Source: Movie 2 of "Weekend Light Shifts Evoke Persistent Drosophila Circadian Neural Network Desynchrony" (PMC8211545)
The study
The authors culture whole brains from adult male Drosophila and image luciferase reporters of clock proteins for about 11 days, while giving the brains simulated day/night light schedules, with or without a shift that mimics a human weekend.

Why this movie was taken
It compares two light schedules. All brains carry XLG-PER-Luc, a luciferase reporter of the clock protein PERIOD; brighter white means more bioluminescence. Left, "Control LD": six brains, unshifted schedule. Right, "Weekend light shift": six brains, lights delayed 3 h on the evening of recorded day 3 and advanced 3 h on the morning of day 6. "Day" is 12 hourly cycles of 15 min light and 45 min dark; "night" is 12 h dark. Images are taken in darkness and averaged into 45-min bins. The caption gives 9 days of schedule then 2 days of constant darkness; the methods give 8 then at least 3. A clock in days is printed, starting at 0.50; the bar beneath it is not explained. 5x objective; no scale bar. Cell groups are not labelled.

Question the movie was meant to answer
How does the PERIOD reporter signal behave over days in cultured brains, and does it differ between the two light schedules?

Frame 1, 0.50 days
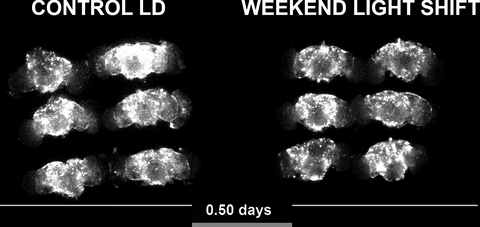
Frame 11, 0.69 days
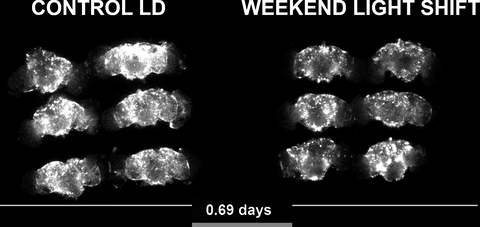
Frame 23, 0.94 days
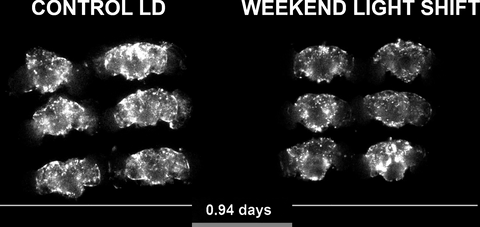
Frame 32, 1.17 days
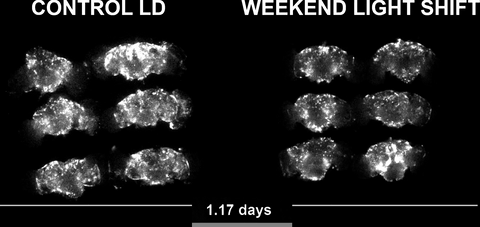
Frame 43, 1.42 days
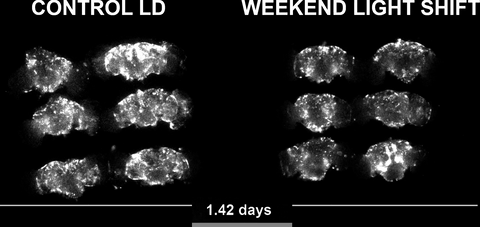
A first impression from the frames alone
Image spacing reveals the light phase, and puts the PER reporter high in late day and low in mid-night. Seen: through 8.5 days, printed times move in 2 h steps from x.0 to x.5 and 1.5 h steps from x.5 to x+1.0. Fifteen minutes of light per hour leaves one 45-min dark bin per hour, while continuous darkness yields more bins, so x.0-x.5 is probably day and x.5-x+1.0 night. Control reporter is then high near 0.33-0.5 (late day) and low near 0.81-0.87 (mid-night). In other work PER protein in clock cells accumulates during the night, so this summed signal is nearly the reverse. Possible causes are glia or other cells with another phase, reporter turnover that differs from native PER, or luciferin and metabolism changing with light. This may explain the apparent PER/TIM phase mismatch in the summary.

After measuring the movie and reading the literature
Backwards-looking clock protein timing is probably a labelling error
By the clock printed on the movie, the PERIOD reporter glows most in late day, opposite to the normal night-time rise, but the paper's own graph, another of its movies and an early change in all six control brains suggest that the printed clock is about half a day off.

No light log is available, so the central question, which time axis is right, cannot be tested directly. What follows is indirect.

PERIOD protein in fly clock cells normally builds up at night. The first reader saw that Movie 2's clock moves in 2-h steps for half of each day and 1.5-h steps for the other, took the first half as lit, and concluded that the PER reporter peaks in late day.

Both measurements hold. The steps are as described, until 9.00. On this clock all six control brains peak at 8.7-9.0 h and all six shifted brains at 9.3-10.3 h; only 21 of 15,428 rhythmic control pixels peak outside 6-12 h. No separate dawn-peaking cells are seen, although diffuse light could hide them.

The step to biology is not supported, because the printed clock is no record of light. Movie 1's stamps keep daytime spacing until day 9, although its caption says darkness began after 7 days. Its TIM signal does peak at night, so its phase looks right.

For Movie 2 the best reading is a half-day slip. Fig 7C's peaks sit a constant 0.40 day before the printed clock in 7 of 7 control peaks and 0.39 day in 6 of 6 shifted ones; counting image 1 as lights-on leaves 0.07-0.08 day. Fig 7's ticks mark lights-on, and the text says the peak comes just before lights on. This shows that the axes disagree, not which is wrong. Independent staining puts neuronal PER high at ZT21 and low at ZT9, and glial PER in phase with neurons.

A second clue is timing. From clock 8.81 to 9.00 the signal falls in control brains where it had risen in the five earlier cycles, in 6 of 6 brains, before the printed schedule changes. A slip would put the start of darkness near 8.5, after the 8 light days in Methods. The shifted brains are weaker support: 6 of 6 against the two cycles before, 0 of 6 against all of cycles 3-7. The weaker evening fall is itself not unusual (2 of 6 and 3 of 6 brains), and some drift is already present in cycle 7.

Other evidence also goes against a simple slip. Movie 3 peaks near printed dusk, and Figs 3 and 4 plot about the same phase. The source paper thus shows one reporter at two nearly opposite phases, with no comment in what I read. The weekend shift fits either timing. A true late-day peak keeps about 9%.

The cause of the slip is untested. The use of this result is a caution: do not read light phase or PER/TIM lag from these movie clocks.

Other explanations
(a) Clock right and PER-luc really peaks in late day in this tissue (glia, turnover, luciferin or metabolism): about 9%. For: Movie 3, Figs 3A and 4A. Against: Fig 7; early change in 6 of 6 control brains; only 21 of 15,428 rhythmic control pixels peak outside 6-12 h, so no separate dawn-peaking neurons are seen (at 5x, diffuse light could mask them); optic-lobe glial PER is in phase with neurons. A general luciferin rhythm should move TIM-Luc too, which peaks at night (inference).
(b) Clock phase right, DD began at 8.0 (Methods, 8 d): about 7%. A delayed response could first show at 8.8. Against: clock 8.00-8.42 is normal in control (cycle 7 outside the range of cycles 3-6 in 0 of 6 brains); Fig 7 still conflicts.
(c) Another offset, missing frames, or culture decline producing the early change: about 4%. The drift in cycle 7 favours some decline; the sign reversal in control does not.
(d) Display or saturation making the rhythm: <1%; 12 of 12 brains rhythmic, little saturation after day 3.

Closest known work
Nearest: PMC8211545 (opened; source), same reporter and schedule, peak just before lights-on in Fig 7; differs from the printed movie clock by a constant 0.40 d. What is left as new is only the note that its movie clocks and figures disagree.
PMC6085321 (passages opened): XLG-luc in living flies, pre-death PER signal at ZT18-20 'similar to previous cycles'; same reporter, night phase; whole fly, mostly peripheral.
PMC5120367 (passages opened): neuronal PER staining peak ZT21, trough ZT9 under aligned light and temperature cycles; nearly the reverse of the printed clock.
PMC5868474 (passages opened): optic-lobe glial PER highest ZT24-1, in phase with LNv; antibody, optic lobe only.
PMC5278502 (passages opened): fluorescent PER reporter about 8 h after a transcriptional one peaking ZT14-18; larval LNvs and DN1s.
PMC7382950 (opened): PER-LUC brain imaging; periods but no LD phase.
Roberts et al. 2015 was not found.

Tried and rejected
Background as a light marker: at or below 0.013 grey levels throughout, unusable. WLS shift as tie-break: WLS lags control at 4.54 v 4.39 and 5.53 v 5.40 and rejoins at 6.42 v 6.39, fitting both timings. Weakened fall as proof of DD: dropped to supporting evidence, since control's last fall (31.1) equals that of cycle 4 (31.4). Puncta versus diffuse phase: no useful difference (8.6 v 8.9 h). Movie 3: printed peaks 8.54 then 9.42 give a 21-h cycle, odd for DD, and its fall weakens on day 9 (with eyes, 35.9 to 18.9), after its printed DD starts at 9.0, so Movie 3 does not support an early DD; its schedule is also uncertain. Fig 7 was read by eye, not digitised.

